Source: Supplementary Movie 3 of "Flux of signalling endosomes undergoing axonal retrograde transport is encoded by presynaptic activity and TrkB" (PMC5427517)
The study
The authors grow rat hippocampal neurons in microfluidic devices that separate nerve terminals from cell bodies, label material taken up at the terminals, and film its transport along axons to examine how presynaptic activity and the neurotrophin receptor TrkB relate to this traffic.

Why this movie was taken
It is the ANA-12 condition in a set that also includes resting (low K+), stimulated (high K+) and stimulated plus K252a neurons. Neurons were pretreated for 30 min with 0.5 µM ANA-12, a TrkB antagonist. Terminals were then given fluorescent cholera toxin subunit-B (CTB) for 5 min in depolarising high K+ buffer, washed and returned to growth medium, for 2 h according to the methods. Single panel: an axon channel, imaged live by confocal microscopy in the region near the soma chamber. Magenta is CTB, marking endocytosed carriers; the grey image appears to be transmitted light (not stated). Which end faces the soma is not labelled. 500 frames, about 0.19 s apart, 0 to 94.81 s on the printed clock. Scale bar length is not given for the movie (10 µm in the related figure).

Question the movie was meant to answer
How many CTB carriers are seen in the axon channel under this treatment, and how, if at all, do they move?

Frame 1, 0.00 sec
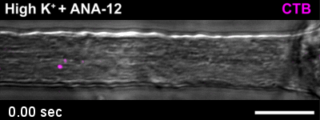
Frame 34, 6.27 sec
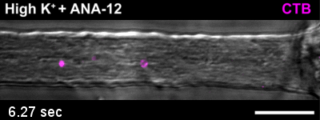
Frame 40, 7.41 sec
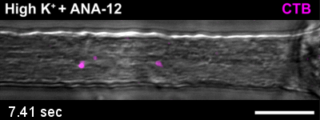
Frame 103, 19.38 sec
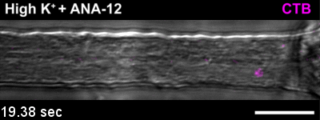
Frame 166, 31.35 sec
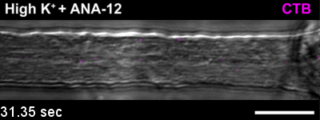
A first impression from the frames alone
A row of long-lived stationary CTB sites lies along one axon line, and carriers may dock at and leave them. Frames: dim CTB puncta recur at three nearly fixed places along one line, roughly 2.5-3 µm apart if the bar is 10 µm. At least two of the three show label at 0, 5, 11, 13, 22, 32, 38, 40, 55 and 91 s, each flickering in brightness. Further dim spots recur on almost the same line in the mouth-side half (about 27, 49, 54, 57, 67 and 70 s) and at the mouth. The notes treat these as separate parked carriers. One carrier seems to wait at the third site and leave near 11.4 s, yet label is still seen there at 13 s and later. Inference: these could be fixed stations in one axon (en passant boutons, mitochondria, lysosomes or late endosomes) where CTB carriers pause, deliver or are held. Regular spacing from three sites could be chance.

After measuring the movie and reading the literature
Fixed dim tracer spots along one axon line
In one film, five dim spots of swallowed tracer stay in place along one narrow line of an axon bundle while most carriers pass on neighbouring lines, and a single carrier stopped beside one spot for about 7 seconds, too little to show that the spots are docking places.

Two limits come first. What the spots are could not be tested, because the movie has no second marker. Docking was tested and not supported, although the tests are weak.

The spots are real. In this one movie five fixed CTB spots, plus one at the edge, lie on nearly one line. They are present in 76-100% of time bins in frames 121-460; a stricter whole-film test keeps four of five, and three are dim or absent early on. The bundle hardly drifts. Signal falls with a focus loss and returns with it, so this is not a camera pattern. Alignment is better than random (4 of 4 strict sites, p 0.004), but was noticed first and tested afterwards, and neither testable other movie shows it significantly. Spacing is not regular: 3.1, 2.6, then about 24 um.

The flicker is mostly noise, and slower brightness changes follow focus at four of five sites. Most carriers run on lanes above and below the line; of 36 tracked carriers none came within 2 px of three strict sites and two did at the fourth.

One dim carrier, missed by that tracker, does run along the line. It stops beside the third site for about 7 s and leaves near 11.4 s, as the first reader suspected. It also stops at x 110 and slows near x 127, where no strong spot exists. One hit in two automatically found stops is expected by chance (p 0.31). The site was labelled before arrival and gradually brighter afterwards (p 0.008). The same test gives such a rise in 22 of 174 placebo windows, though in none of 30 at this site. So a deposit is neither shown nor excluded.

Stationary spots also appear in the resting and K252a movies. The paper marks, counts and draws stationary and dwelling carriers (Fig. 2), and plots more stationary ones with ANA-12 than with high K+ alone (Supplementary Fig. 3). Its unlabelled control is nearly blank (Supplementary Fig. 2a), which argues against autofluorescence. Stationary neurotrophin carriers in microchannels (PMC9008462) and fixed pausing places at nodes of Ranvier (PMC11544082) are known.

Conclusion: ordinary stationary CTB structures, probably in one axon or fascicle beside the busy ones. Seen: five fixed, roughly aligned spots and one stop. Inferred or untested: organelle identity, single axon, docking, exchange, any effect of ANA-12. Low interest.

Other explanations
(a) Docking stations, about 7%. For: 1 carrier stopped within 1-3 px (0.2-0.5 um) of site 96 for 7 s; label there was higher afterwards, with no comparable rise in 30 placebo windows at that site. Against: 1 of 2 automatically found stops is at a strong site (chance p 0.31), or 1 of 3 counting the slowing at x 125-129; the same-size test fires upward in 22 of 174 placebo windows; the rise is a ramp, not a step; the site was labelled before arrival. Field-wide test: 1 of 13 pauses at a site, p 0.14; that one hit coincided with a bright carrier passing close by. The tracker missed the dim carrier, so the negative is weak. (b) Autofluorescence or debris, about 8%: fits fixed position and focus dependence; Supplementary Fig. 2a speaks against. (c) Camera pattern or compression, under 2%: vanishes with defocus. (d) Regular bouton array, about 3%: spacing 3.1, 2.6, 24 um speaks against; no synaptic marker.

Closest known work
Nearest, opened: PMC5427517 (source) - stationary and dwelling CTB carriers, including the ANA-12 condition; does not ask whether stops recur at fixed places. PMC9008462 (opened, passages): BDNF quantum dots in microchannels of sensory axons, 77 of 400 stationary, some later resuming; cites Chowdary 2012 (not opened) for pauses attributed to local structures. Other cargo and neuron. PMC11544082 (opened, passages): signalling endosomes pause and accumulate at nodes of Ranvier in vivo; real fixed pausing places, but myelinated axons. PMC6884526 (abstract only in search): TrkB amphisomes signal at presynaptic boutons on the way to the soma. Left as new: only the alignment of a few fixed spots in one film and one 7-s stop beside one of them.

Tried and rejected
Regular spacing (3.1/2.6/24 um). Flicker as arrival and departure (fast part near noise; slow part follows focus at 4 of 5 sites; site 96 is the exception). Camera pattern (defocus). Pause-at-site tests: main 1 of 13, p 0.14; resting 2 of 9, p 0.21; K252a 0 of 5; stimulated 2 of 39, p 0.02, but its 'sites' are crowded lane pixels where carriers pause, so circular. Label-deposit test: real p 0.008, placebo 22 of 174. The path follower of a check stuck at x 110, so its second stop is overlong and the third slowing is only in a check. Bright stops at x 20 and 37 are single parked carriers with clean arrival and departure steps, so such steps are detectable. After frame 488 sites 96, 237, 293 are near background; 63 and 81 are ambiguous because carriers pass nearby.

